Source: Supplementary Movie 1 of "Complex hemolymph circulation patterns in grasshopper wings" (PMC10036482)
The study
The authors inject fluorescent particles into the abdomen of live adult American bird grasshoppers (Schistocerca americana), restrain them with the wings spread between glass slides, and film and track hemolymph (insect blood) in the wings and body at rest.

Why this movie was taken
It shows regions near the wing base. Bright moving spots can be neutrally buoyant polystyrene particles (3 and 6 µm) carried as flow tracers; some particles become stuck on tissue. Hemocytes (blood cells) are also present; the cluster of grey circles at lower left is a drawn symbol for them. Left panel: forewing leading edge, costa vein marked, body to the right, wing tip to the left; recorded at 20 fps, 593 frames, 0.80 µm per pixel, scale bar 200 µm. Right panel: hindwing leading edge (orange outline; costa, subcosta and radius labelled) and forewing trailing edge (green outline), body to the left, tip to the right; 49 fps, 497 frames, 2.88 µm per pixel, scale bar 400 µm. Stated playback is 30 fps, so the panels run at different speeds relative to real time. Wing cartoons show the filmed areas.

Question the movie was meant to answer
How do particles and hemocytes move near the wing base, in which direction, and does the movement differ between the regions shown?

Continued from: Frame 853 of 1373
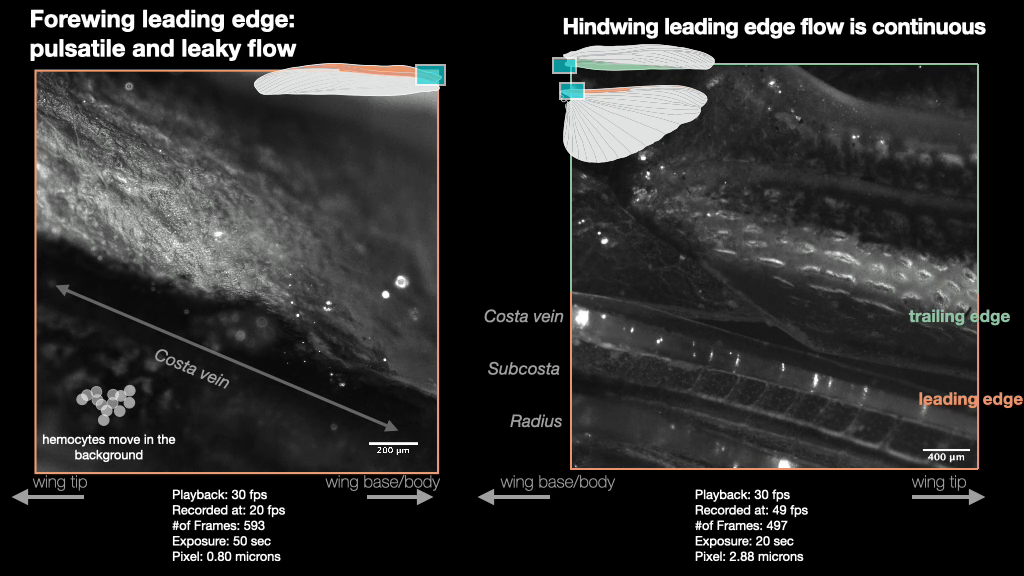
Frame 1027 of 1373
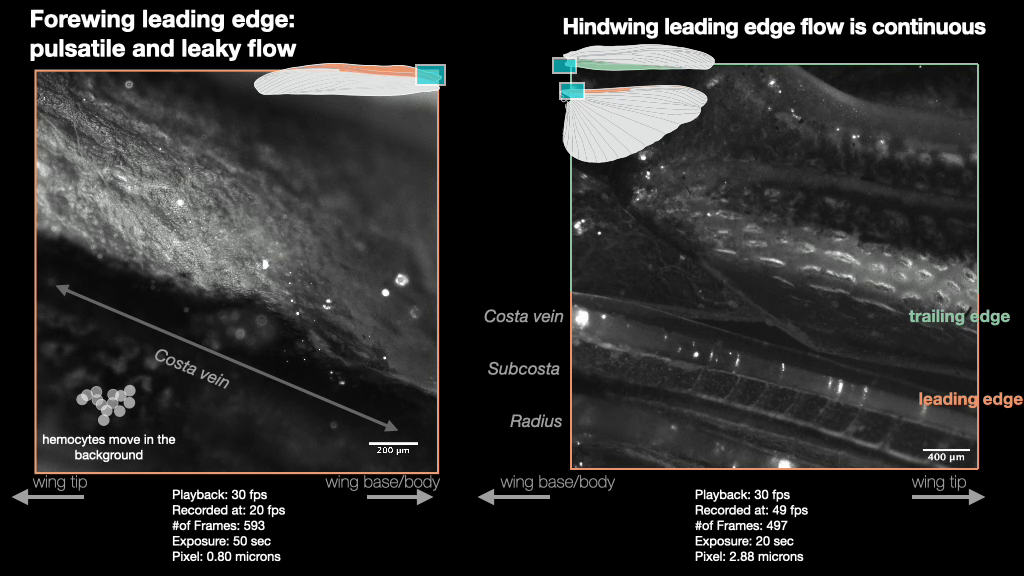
Hemolymph in the forewing base alternates between rest and fast backflow, with slower outward returns. The arrested clump is carried about 370 µm toward the body, glides back over about 2 s, and is drawn bodyward again twice before the interval ends, so its halts were pauses, not permanent snagging. In the second backflow two tracers in the tipward tissue become curved streaks roughly 190 and 145 µm long, implying at least 3 to 4 mm/s for a 50 ms exposure, while a third, nearer the body, stays compact. Pressure changes from the body therefore probably drive fast winding channels while adjoining spaces move much less. The backflows begin 2.5 to 3 s apart. They repeat the first pass through the recording and are not extra pulses.

Hemolymph in the hindwing costa moves steadily toward the tip at about 60 µm/s, passing the stuck points with no pause or reversal. At the hinge, tracers from the forewing's trailing edge keep crossing toward the body. Several rush in near frame 910, some linger, and those remaining are swept along together near frame 985, so drainage stays pulsed while supply is even. The costal round bodies remain fixed.

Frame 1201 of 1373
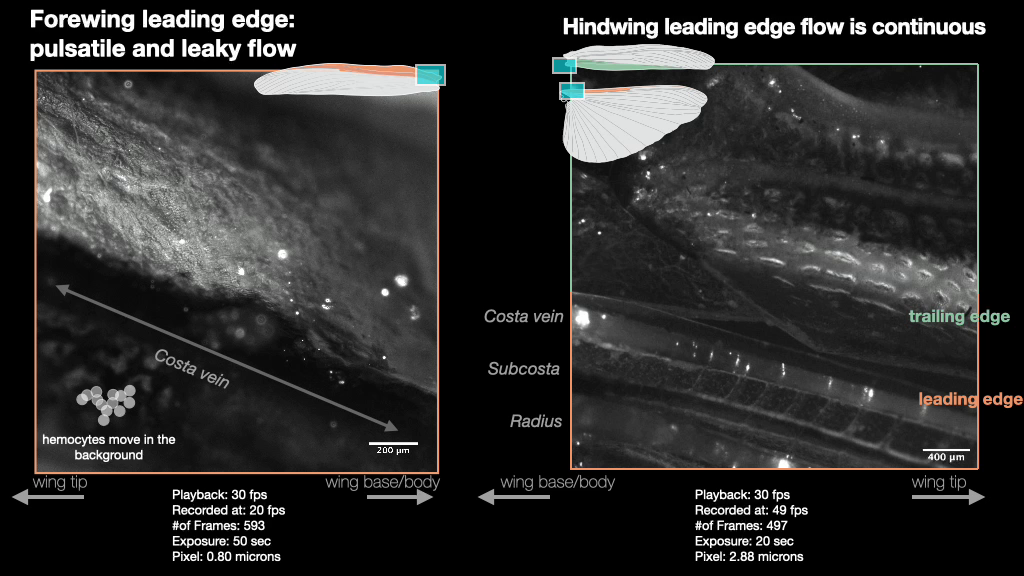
Hemolymph in the forewing base reverses three more times along the same preferred path, with four or more tracers sometimes in the tissue beside the costa. Between reversals several tracers move outward together and two reach the tipward limit. The last backflow is the fastest: one streak on the winding route is roughly 250 µm long, which implies about 5 mm/s toward the body for a 50 ms exposure. The route is therefore probably a low-resistance channel, flanked by spaces where the same pressure change moves tracers much less. By the end, after the rebound, the bodies are mostly compact, spread from the tipward limit to the bodyward tissue. All of this repeats the first pass, so the tracer load is not new and net direction stays open.

Hemolymph in the hindwing costa continues toward the tip at about 75 µm/s, with every moving tracer going the same way and none reversing. This supports the panel's "continuous" label directly. At the hinge, two more bursts near frames 1070 and 1143 carry tracers toward the body, fast on entry and then slowing, as expected of pulsed drainage. The costal round bodies still do not drift.

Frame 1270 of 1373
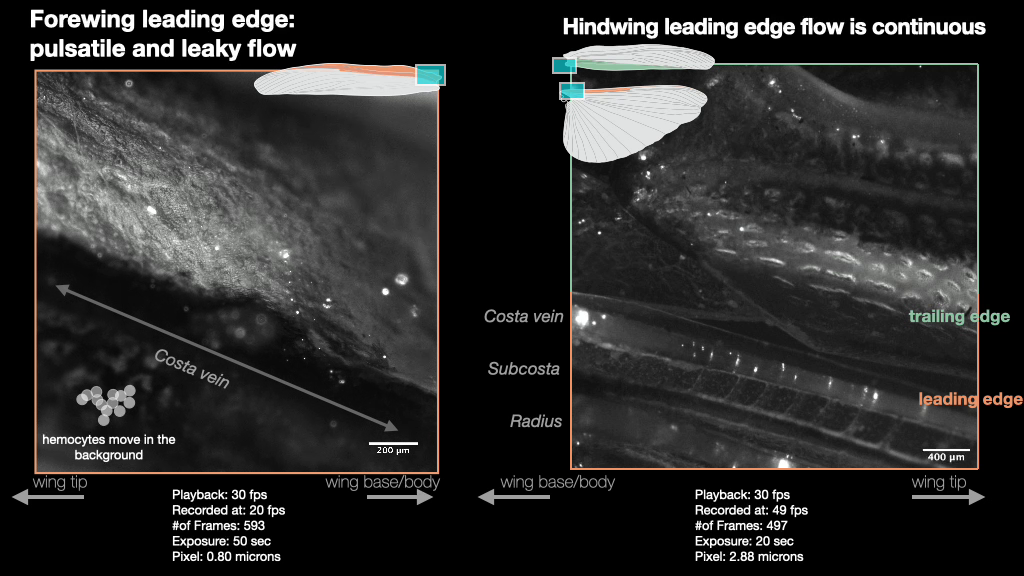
Hemolymph in the forewing base goes through an almost complete to-and-fro stroke, leaving little net transport. In the tissue beside the costa, a bright body moves roughly 180 then 250 µm tipward, forming a trio with two nearly stationary bodies. The flow then reverses: one or two bodies streak, and the trio lies about 200 to 500 µm closer to the body. On the rebound, the leading body advances about 310 and then 190 µm, ending where it was about 2.3 s of recorded time earlier, if it is the same one. The bodyward one also nearly returns, while the third stops about 140 µm short. Oscillating body pressure probably moves the trio together, with unequal resistance setting each stroke.

This sequence closely matches the surge I described just before the apparent restart, so it is probably a replay, not an independent pulse.

Hindwing costa tracers keep moving toward the tip at nearly 0.1 mm/s until about frame 1222, then all freeze at once. That is 497 frames after the panel began, so its recording has ended and the stop is not arrested flow. Costal round bodies stay fixed.

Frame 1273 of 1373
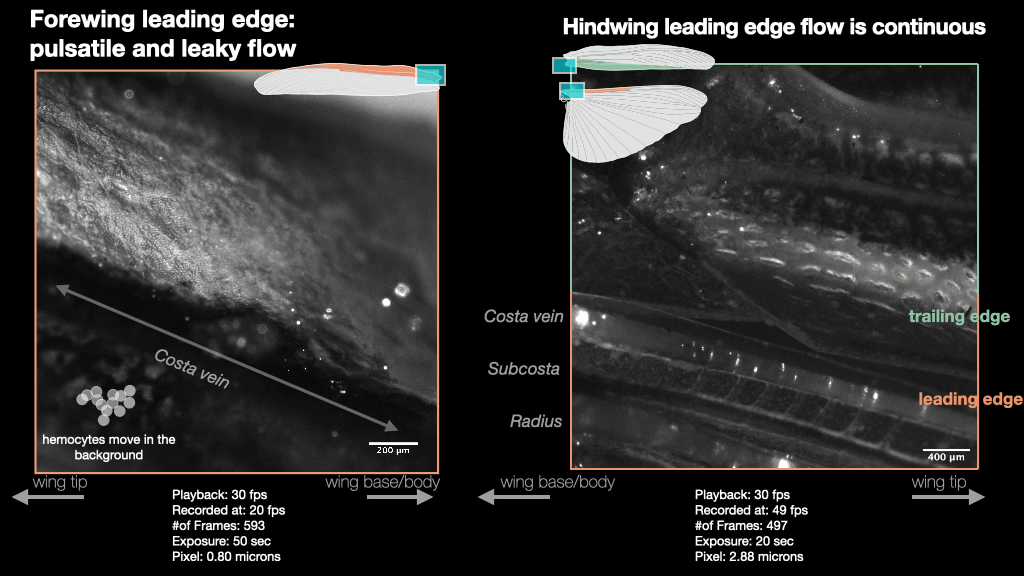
The hemolymph has done nothing new here; the forewing recording has almost certainly ended and gone back to its start a second time. The trio of mobile tracers in the tissue beside the costa vanishes within two or three frames, while the tissue, the stuck border particles, the pair nearer the body and the costal round bodies all shift together by about 45 µm across the wing. The same combination occurred about 605 frames earlier, close to the 593-frame clip length, which makes a replay far likelier than a wing twitch with a flushing surge.

The forewing therefore gives one record of about 30 s, and its pulses should be counted once.

The hindwing tracers do not change. Its 497 frames ran from about frame 725 to 1222, so this is a held image and not arrested flow.

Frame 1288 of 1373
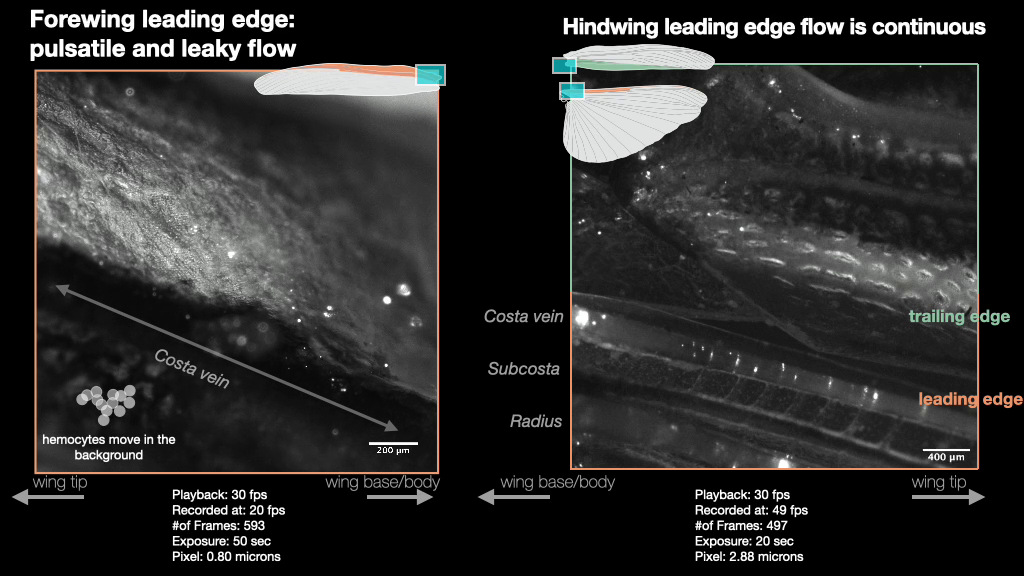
Hemolymph in the forewing base runs back toward the body and brakes to a halt within about half a second of recorded time. After two streaks mark fast flow in the tissue beside the costa, the brighter tracer goes about 170 µm bodyward, then 50 µm, then stops. If the first streak is the same tracer, it had just covered about 400 µm in 0.15 s. That is near 3 mm/s, which agrees with the streak's length. A dimmer companion slows in parallel, with 170 µm, 60 µm, then rest.

Two tracers fading together argues against separate snagging. In channels this small, viscosity stops fluid almost at once, so the gradual slowing means the driving pressure difference itself decayed, probably through body pumping or wing-heart suction easing off.

This replays the recording's opening, so it adds no new pulse, but the bodyward direction is now clearer than at frame 700. The costal round bodies stay fixed, and the hindwing still looks held.

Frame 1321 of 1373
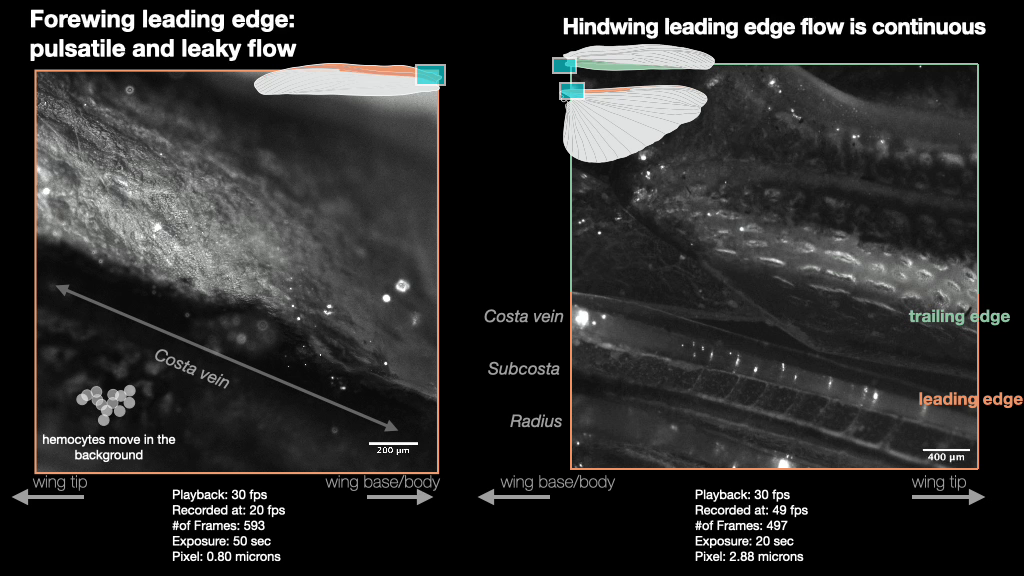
Hemolymph in the forewing base turns from rest to a tipward push that fades into slow outward creep. The brighter tracer in the tissue beside the costa advances roughly 110, 75 and 90 µm tipward in successive quarter-second steps, then only about 20 µm in each of the next three, always the same way. Its companion streaks further tipward, at about 1.4 mm/s for a 50 ms exposure, and parks at the tipward limit of the view while the brighter one still creeps, so neighbouring spaces again carry flow at unequal speeds.

The continued creep suggests that a small pressure difference persists after the main push, perhaps as elastic tissue relaxes or the body's pumping phase tails off. The tracer covers about 325 µm outward, but if it made the whole preceding backflow it has regained only about half that distance.

This replays the opening, so it adds no new pulse. The costal round bodies stay fixed, and the hindwing still appears held.

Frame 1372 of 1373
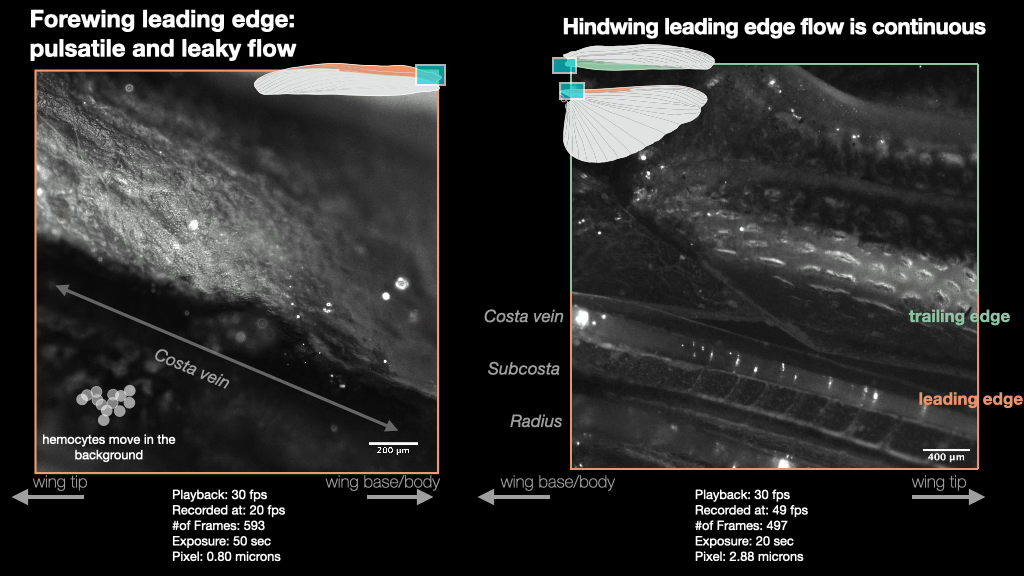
Hemolymph in the forewing base reverses out of its slow outward creep, rebounds and rests, without fully undoing the backflow. The bright tracer clump beside the costa goes about 240 then 190 µm bodyward in 0.85 s. It then turns tipward, covering roughly 225 µm and stretching on its way, then about 75 µm, and holds still for the last 0.85 s. The stretched clump between the turning point and the resting place makes one tracer likelier than several.

It stops about 150 µm bodyward of its starting point. Unequal strokes probably reflect changing body pressure and wing-heart suction. They could sum to net transport, but one clump over one stroke cannot give its direction.

This replays the opening and adds no new pulse. The forewing shows pulsatile, reversing movement outside the marked costa. The hindwing, now a held image, showed one-way flow toward the tip in the costa and pulsed return toward the body at the hinge. Costal hemocyte drift was never evident.

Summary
In insects generally, body and wing pumps drive hemolymph through veins that serve living wing tissue. Here, hemolymph in the forewing base moved to and fro through tissue beside the marked costa. About ten times in one 30 s record, tracers ran hundreds of micrometres back toward the body, usually fast, then returned tipward more slowly and crept or rested. Backflows began 2.3 to 4.7 s apart, about 3 s on average, and streaks imply peaks near 5 mm/s. Neighbouring tracers moved unequally, which suggests connected spaces of unequal resistance, probably driven by changing body pressure.

The forewing clip starts near frame 61 and restarts near 667 and 1273, so later pulses are replays and earlier stillness is a held image.

The hindwing plays only from about frame 725 to 1222. Hemolymph in its costa moved toward the tip throughout: it surged to about 0.6 mm/s near frame 778, then settled to a steady 60 to 100 µm/s without reversing. At the hinge, tracers from the forewing's trailing edge crossed toward the body in bursts.

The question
The movie largely answers this. In the forewing leading edge, movement is pulsatile, runs in both directions and lies outside the marked costa, which supports leaky flow; frames 97 to 256 and 604 to 664 show it most clearly. Its net direction is unresolved, because one clump drifted bodyward over several strokes while other tracers left and entered at the tipward limit. In the hindwing costa, flow is confined to the vein, one-way toward the tip and continuous, though not constant (frames 725 to 1222). At the forewing's trailing-edge hinge, flow is toward the body and pulsed (frames 781 to 1160). The regions therefore differ in direction, rhythm and confinement, and together show supply along a leading edge and return along a trailing edge. I could not confirm hemocyte movement: the round costal bodies stayed fixed, despite the panel's caption.

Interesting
First, the forewing rhythm is about 0.3 Hz, well below the heartbeat of 0.8 to 1.0 Hz measured in this species (PMC2672055). Slower body movements such as abdominal pumping are a better candidate; in a beetle, abdominal pressure pulses last 0.9 to 3.35 s but recur less often, at about 0.09 Hz, against a 1.0 Hz heart (PMC6465363). Confidence is moderate, since no pump was filmed. Recording abdomen, heart and wing flow together would test it.

Second, supply in the hindwing costa is even while drainage at the hinge comes in bursts roughly 1.2 to 1.7 s apart. Suction by a thoracic wing heart could produce this, since wing hearts aspirate hemolymph from adult wings (PMC10113369). Confidence in the interval is low, because few tracers cross. Filming the hinge and wing heart together would show whether they share a rhythm.

Third, forewing tracers repeatedly follow one branching, winding route, probably a low-resistance channel, and look roughly 25 to 40 µm across, far larger than the injected particles. They may be aggregates, perhaps bound by hemocytes, but they saturate the camera, so glare could enlarge them. Micro-CT of the region and hemocyte staining of withdrawn hemolymph would help decide.

